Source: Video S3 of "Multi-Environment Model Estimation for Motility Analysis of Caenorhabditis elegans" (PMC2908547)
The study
The authors present MEME, software that separates a nematode from its background and extracts its centreline ('skeleton') in films from different locomotion environments. The user outlines the worm and marks its width in a single image; the software learns intensity models of worm and background from it and applies them to the other images.

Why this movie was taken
It is one of two crawling examples. The raw footage was not filmed for this study; it comes from Movie 1 of the supplementary information of Pierce-Shimomura et al. (2008). One C. elegans is on a substrate, in greyscale without fluorescent markers. Three panels show the same moment, left to right: raw image; binary segmentation from MEME (white, pixels classed as worm; black, background); raw image with the computed skeleton superimposed in red. The strain, frame interval and scale of this clip are not stated, and no clock or scale bar is visible in the frames supplied. Head and tail are not labelled.

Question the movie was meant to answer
How does the worm move and change posture on the substrate, and how do the computed mask and skeleton compare with the worm in the raw image over time?

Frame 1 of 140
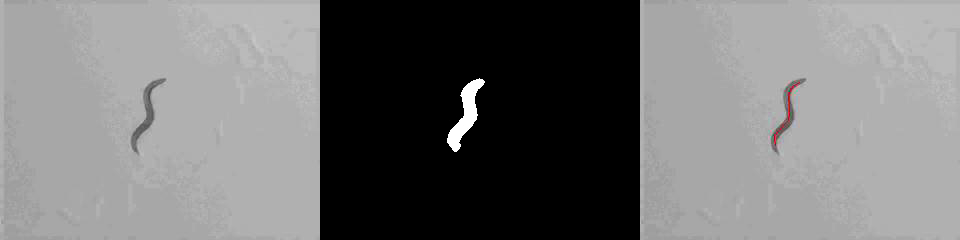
A single *C. elegans* is lying on a substrate, holding the S-shaped posture of a crawling worm: at least three bends of alternating sense are spread along the body, so opposite sides must be shortened at different positions at once. In this species, a crawling worm lies on its side and bends dorsoventrally. Rows of body-wall muscle pull against a pressurised body and elastic cuticle; cholinergic motor neurons contract one side while GABAergic neurons relax the other. Work elsewhere shows that B-type motor neurons sense bending of neighbouring segments, helping to pass each bend from head to tail during forward movement. The surface resists sideways slip more than lengthwise sliding, so the travelling bends become thrust.

The film tests how that wave changes posture and whether MEME's mask and skeleton follow it. One frame cannot show whether the wave is running, or in which direction. One end narrows to a finer point and is probably the tail, but this is uncertain.

The mask preserves the main bends but is thicker than the animal and turns that slender tip into a blunt knob, so its width is not anatomical. The skeleton follows the trunk but stops short of the tips, where shallow bending could be missed.

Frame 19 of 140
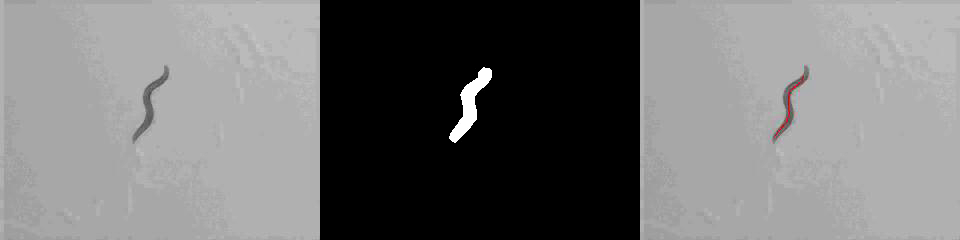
The worm is crawling steadily toward its blunter end, by roughly an eighth of a body length, while a bending wave passes back along the body. The two mid-body bends stay almost fixed on the substrate as the body slides through them. The slender end trails, losing its hook as it is drawn up to where the last bend lay. So there is little sideways slip, and each segment follows the path of the one ahead.

The leading end first straightens, then hooks the opposite way, starting a new bend. This supports a forward-moving head, although a reversal with the ends misidentified is not excluded. Head motor circuits probably switched contraction to the opposite side there, with stretch-sensitive motor neurons relaying earlier bends tailward.

MEME follows the trunk, but its mask fills the new hook into a knob and the skeleton stops short of it, so the bend's onset is largely missed. The trailing knob disappears as that end straightens, so knobs seem to mark sharply curved tips.

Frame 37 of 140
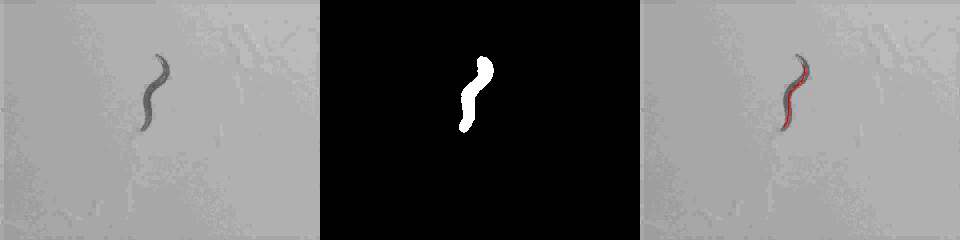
The worm is still crawling the same way, about an eighth of a body length further, and is turning the leading hook into a full body bend. Its tip does not hold the hook steadily. It opens until the front end is nearly straight around frame 30, then flexes quickly back to the same side by about frame 35. Muscles on the inner side of the curve probably relaxed at the very tip and contracted again, with no lasting switch to the opposite side yet. The second flexion involves only the front tenth or so of the body, while the bend behind it keeps growing, so it may be a small head movement added to the main wave. The bend's apex stays nearly fixed on the substrate while new body feeds into it.

The middle bend also holds its place, and the one behind it now lies near the tail as the trailing end is drawn up. Bends therefore arise in front and shift tailward relative to the body, as expected if motor neurons relay curvature between segments. The leading tip now looks slender too, so taper is weak evidence for which end is the head.

The mask's leading knob lengthens into a bent stub, and the skeleton enters the new bend but stops near its apex, omitting the moving tip.

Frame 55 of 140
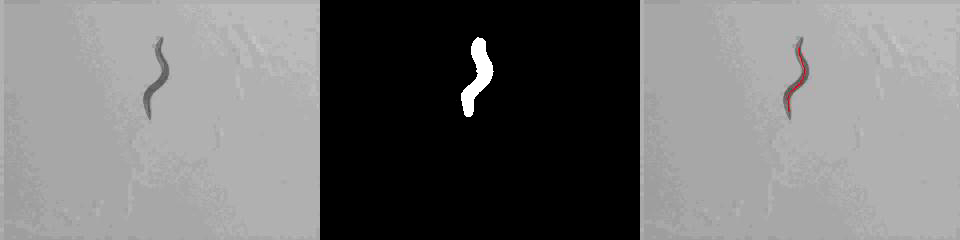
The worm has switched its bending to the other side at the front, the reversal that was still missing in the last note. As it crawls about another sixth of a body length, the leading end first unfolds from its hook, then points nearly straight ahead, and finally its tip turns to the opposite side. Contraction has probably passed to muscles on the other side there, while the muscles behind still hold the previous bend.

That bend and the one behind it stay almost fixed on the substrate as the body slides through. The rearmost bend runs off the trailing end, which straightens and swings into line behind the bend ahead. One bend thus leaves as another begins, keeping the posture undulating. Bends would also start at the leading end in a reversal, so this does not prove which end is the head.

The skeleton now follows the front bend past its apex but misses the newly turned tip. The mask shows that turn only as a blunt, upright end.

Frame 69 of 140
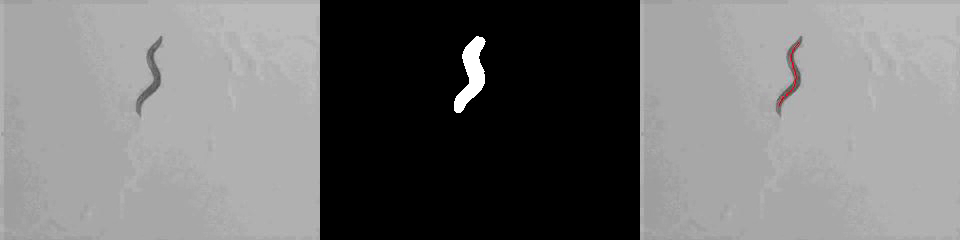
The worm keeps crawling the same way, about a tenth of a body length further, and turns the sideways turn of its leading tip into a full body bend. The front end swings outward until about frame 62, so muscles on the inner side of this curve were probably contracting up to then. The tip then straightens, and in the last few frames begins to turn back toward the opposite side. Contraction has probably just switched sides again at the tip, while the curve behind it is still held.

The middle and rear bends hold their places relative to marks on the substrate; the apparent backward drift of the whole worm late in the interval is a shift of the field of view, since those marks move with it. The body slides through the rear bend until only a short hook remains at the trailing end, as expected if each tail segment follows the curvature of the one ahead. Progress per frame is similar to before, suggesting a steady rhythm.

The skeleton now enters the new front bend. At the rear, it omits the slender tip, and the mask rounds off the remaining hook, so a bend's exit is under-measured as its onset was.

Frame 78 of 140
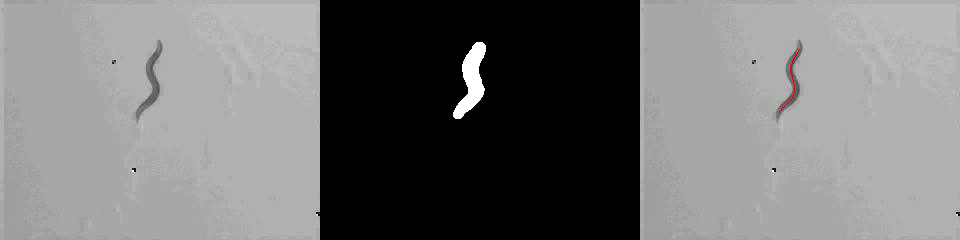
The worm keeps crawling toward its leading end, about a twentieth of a body length further, and its front is well into the next half-cycle. The tip's turn back toward the opposite side, only just visible before, grows into a definite curve, while the bend behind it has become a full body bend. Head muscles have probably relaxed on the previously shortened side and contracted on the other, while the segments behind still hold the previous curve.

Both main bends lie further back along the body than before. The whole worm again slips rearward in view, but the substrate marks shift about twice as far, so this is field movement rather than a reversal. The trailing hook flattens as the tail is drawn into line, so one bend runs out while another begins, as before.

The skeleton follows both main bends but ends before the turning tip, which the mask rounds into a blunt cap; the head switch is therefore clearest in the raw image.

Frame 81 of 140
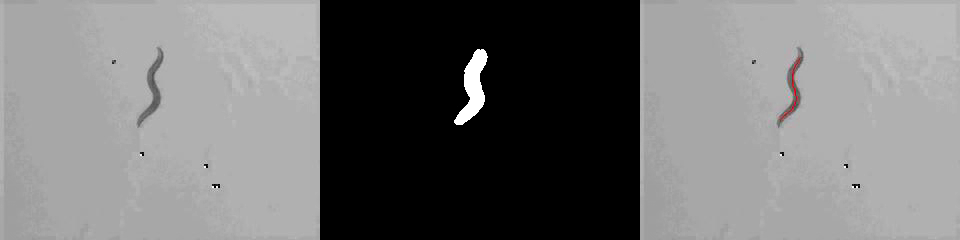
The worm is continuing the front-end reversal seen in the last note. Its leading tip now curls more clearly toward the opposite side, while the bend just behind keeps its original sense, so contraction at the tip has probably switched sides ahead of the next segments. Over so few frames the change is small, and the new curve is still only a short hook.

The whole worm slips rearward in view again, but this alone does not indicate backing up: both main bends shift slightly toward the trailing end relative to the body, whereas backward crawling would send them the other way. The tail keeps straightening as the last bend runs out.

MEME adds a small notch to the mask at the leading end, although the worm has one tip. The skeleton omits that tip, and its rear end shortens and lengthens between frames, so its length changes are not muscle shortening.

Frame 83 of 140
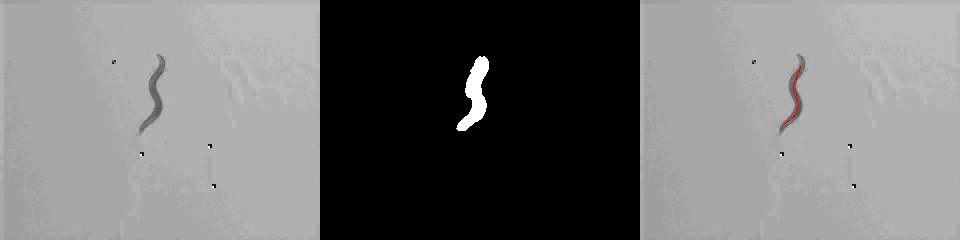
The worm continues its half-cycle with only a small change in posture. Its leading tip curls a little further toward the opposite side, and the bend just behind keeps its sense, so the switch in contraction at the tip has probably not yet spread to the next segments. The two main bends hold almost their previous positions along the body, the more forward one perhaps slightly further back, and the tail stays nearly straight.

The whole worm slips rearward by nearly a tenth of a body length. The surface texture appears to shift with it, and no wave runs toward the leading end, so this is probably field movement again, not backing up; true progress is too small to judge here.

MEME's mask develops a sharp step between the two main bends, whereas the raw body curves smoothly there, so this is no sudden muscle kink. The skeleton still follows the trunk but omits the curling tip, and its rear end shortens and recovers while the body does not.

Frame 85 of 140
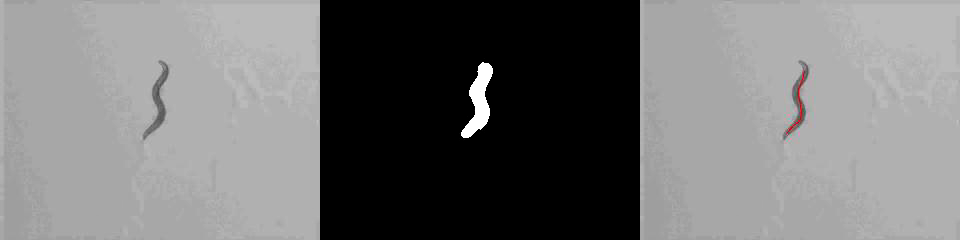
The worm is still in the same half-cycle. Its leading hook reaches slightly further toward the opposite side, while the curve just behind it keeps its sense, so muscles on the newly shortened side of the tip are probably still contracting. The boundaries between the bends all lie a little further back along the body, by roughly 1 to 3% of its length. This matches the wave's earlier pace, so the wave is still running and only looks still because the interval is so short. The tail remains nearly straight.

The worm again slips rearward in view, by under a tenth of a body length. The substrate marks shift the same way, by slightly more, and no wave travels toward the leading end, so field movement accounts for the slip and gives no evidence of backing up.

The mask's false step between the main bends smooths out, while a new notch appears beside the rear bend where the raw body is smooth. The skeleton cuts along the inner edge of the middle bend, so it understates curvature there, and still omits the hooked tip.

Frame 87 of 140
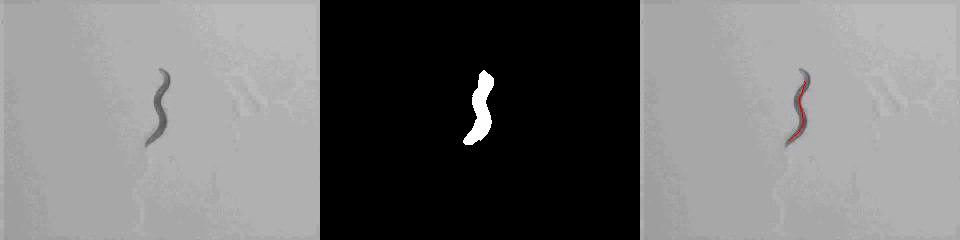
The worm is still in the same half-cycle. The section turned to the new side is slightly longer, with the apex of the curve behind the tip a little further from the leading end. This fits contraction spreading beyond the tip. The change is small, but the bends further back also lie slightly further toward the tail, by about 1 to 3% of body length, so it belongs to the same tailward wave. The tail remains nearly straight.

The worm again slips rearward in view, by under a tenth of a body length, with its posture intact. Surface marks shift by slightly more, and no wave runs toward the leading end, so field movement remains the better explanation than backing up.

MEME turns the slender, hooked tip into an angular point, and the false notch beside the rear bend persists. The skeleton still omits the tip, where the worm's next bend is forming.

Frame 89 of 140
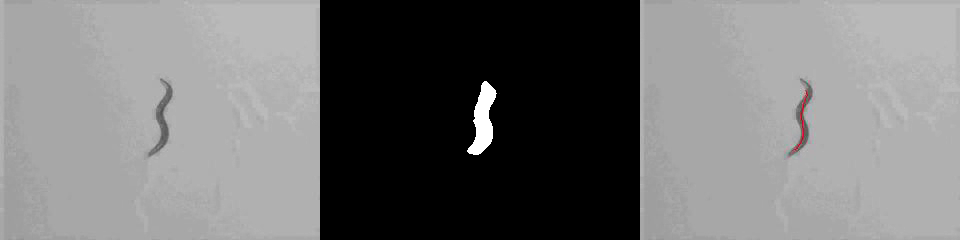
The worm's front bend is settling further back. The hooked tip opens into a straighter section pointing obliquely forward, while the curve behind it keeps its sense and lies slightly further from the leading end. Contraction on the newly shortened side is probably weakening at the very tip as body already curved passes rearward, though a few frames cannot separate this from a brief head movement.

The two bends behind also shift slightly tailward along the body, supporting continued crawling toward the leading end. The worm slips rearward in view by about a tenth of a body length, but the surface marks shift by at least as much, so field movement again accounts for it, and true advance is small.

MEME replaces the opening hook with a slanted end. The false notch beside the rear bend disappears, while a small spur appears between the main bends where the raw body is smooth. The skeleton still starts behind the tip, so it misses this straightening.

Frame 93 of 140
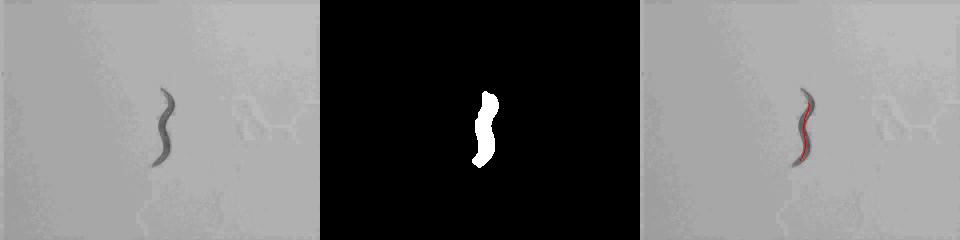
The worm's bending wave keeps travelling tailward. The front bend and the two behind it each lie slightly further from the leading tip than before, by roughly 4% of body length. The rear bend now sits closer to the tail, leaving a shorter oblique section behind it. Because the bends move together and gradually, relayed muscle contraction along the trunk is a better explanation than an isolated head movement, and it favours continued crawling toward the leading end.

The tip still lies on its new side but is nearly straight and has not hooked again, so the next outward swing has probably not begun. The worm slips rearward in view by about a tenth of a body length. The surface marks shift slightly more, so field movement explains the slip and the worm has gained perhaps 3% of its length on the substrate.

MEME's spur between the main bends smooths away, and its mask now shows a shallow hollow between tip and front bend. The skeleton still begins near that bend's apex, omitting the tip.

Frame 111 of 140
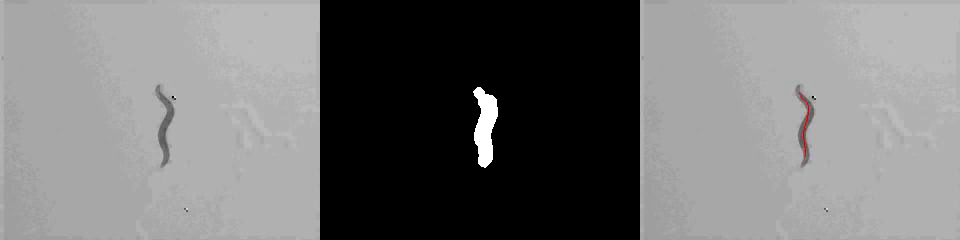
The worm has begun the next head swing, after one more flexion to the old side. The leading tip first curls further toward that side, around frames 95 to 98. It then opens and, from about frame 102, hooks back the opposite way. Contraction has probably strengthened briefly at the tip and then switched sides, while the muscles just behind still hold the previous curve. The brief re-flexion stays near the tip and sends no separate bend down the trunk, so it is probably a small head movement riding on the main wave.

Meanwhile the front and middle bends move tailward along the body. In view they shift rearward by about as much as the surface marks, which stop moving near frame 96, so they stay nearly fixed on the substrate while the body slides through them. Advance is roughly a tenth of a body length or slightly more. The oblique tail section shortens to a small hook as the rear bend reaches the end of the body, so one bend is leaving as another starts, as earlier in the film.

MEME's mask turns the new hook into a necked knob, again marking a sharply curved tip. The skeleton now passes the front bend's apex but omits the hook.

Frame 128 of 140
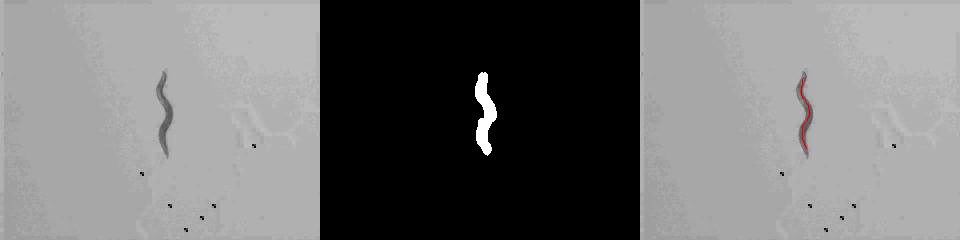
The worm has built the new hook at its leading end into a full body bend while crawling steadily forward, by about an eighth of a body length. Surface marks now hold still in view, so this advance can be read directly. The tip first unfolds from its hook and leans to the new side, leaving a curved region behind it, so contraction has spread beyond the tip. In the last two or three frames the tip begins to turn back toward the opposite side. Head muscles have thus probably just switched again, while those on the inner side of the new bend still hold it.

The two older bends stay almost fixed on the substrate as the body slides through them, and thus lie further back along the body. The rearmost curve runs out at the tail, so one bend again replaces another, as expected if curvature is relayed tailward.

MEME's mask narrows abruptly midway, though the raw worm does not, and gains a false step beside the middle bend. Its leading knob had outlasted the hook, so knobs are poor markers of tip curvature. The skeleton now follows the new bend but still omits both extreme tips.

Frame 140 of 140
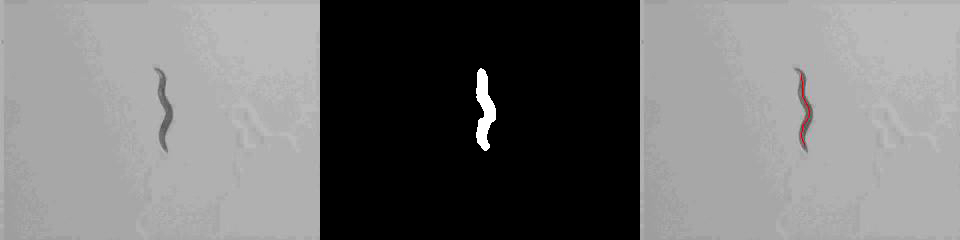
The worm continues the head swing it had just begun, crawling on by roughly a twentieth of a body length. The leading tip hooks progressively further to the opposite side, while the bend just behind keeps its sense. Contraction on the newly shortened side is probably strengthening at the tip, with the switch yet to reach the muscles behind. The middle bend stays nearly fixed on the substrate as the body slides through it, and the tail is drawn up along the same path.

Over the film, the leading end switches sides five times, at intervals of roughly 24 to 36 frames, so a full undulation takes about 60 frames. No wave runs the other way. This suggests one steady forward rhythm and favours that end as the head, though without a time scale its frequency in real time is unknown.

MEME's mask loses the new hook, giving a nearly straight, blunt front section, and keeps the false step beside the middle bend. The skeleton follows the trunk to the last but omits the tip, where each bend begins.

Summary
A *C. elegans* crawled toward one end, probably the head, by roughly one body length. In this species, dorsal and ventral body-wall muscles contract alternately against a pressurised body; B-type motor neurons sense neighbouring bending and help pass curvature tailward (PMC5780042). Because the surface resists sideways slip, the travelling bends become thrust.

The leading tip's curvature switched sides at about frames 3, 40, 67, 101 and 126, so one undulation took about 60 frames. After each of the first four switches, the turn grew into a body bend while an old bend ran out at the tail. The wave moved tailward throughout, at about 0.8% of body length per frame. Between frames 1 and 64, and again from about 97 to 140, bends stayed nearly fixed on the substrate and the rear body followed the front's path to within about 1% of body length over most of its length, so there was little sideways slip. Between about frames 65 and 96 the worm slipped rearward in view, but surface marks moved further. Corrected for this, it gained about a fifth of a body length there and never backed up. Real-time intervals are unknown, so speed and frequency can be given only per frame.

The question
The movie answers it largely for movement and partly for the software. It clearly shows steady crawling by tailward-travelling bends, although the head is inferred. The match to MEME is good for the trunk but poor at the ends. The mask covers about 1.3 to 1.7 times the area of the dark worm in the raw image, rounds off its tips (frames 1, 69), adds false steps (frames 83, 140), narrows abruptly at frames 121–122 although the worm does not, and loses the final hook (frame 140). The skeleton follows the main bends but misses on average about a tenth of the body at each end, so it under-measures where bends begin and end. Its length changes at frames 79–86 are not muscle shortening, since raw body length is steady to within a few per cent. With no manual tracing, these errors are relative to a simple darkness threshold only.

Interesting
1. Compared at the same phase of the cycle (frames 4, 66 and 128), the worm's long axis turns by about 20 degrees, mostly after frame 78, toward the side its tip holds longer (about 35 frames against 24–27). This could reflect a dorsoventral bias that curves the path. Confidence is moderate for the turn, low for the bias, because the timing bias was similar in both cycles while the turn was not. Test: track both ends over many cycles with the vulva marking the ventral side.

2. The tip switches sides while the curve behind keeps its sense (frames 67–83, 126–140). Head circuits may start each bend before trunk segments follow, although elsewhere trunk motor circuits can also generate rhythm (PMC5780042). Confidence is high for the order, low for the mechanism. Test: image calcium in head and trunk muscles, and silence head or B-type motor neurons.

3. The tip's hook opens and then re-flexes to the same side within both longer half-cycles (opening around frames 24–32 and 89–93, re-flexing around 35 and 95–98), without sending a separate bend down the trunk. This resembles head-casts, which elsewhere die out before mid-body, occur at particular phases of the crawling cycle and are driven by SMD motor neurons (PMC7014571). Confidence is high for the movement, low for the cause. Test: film the head at higher magnification with and without SMD silencing, and compare its angle with trunk phase.

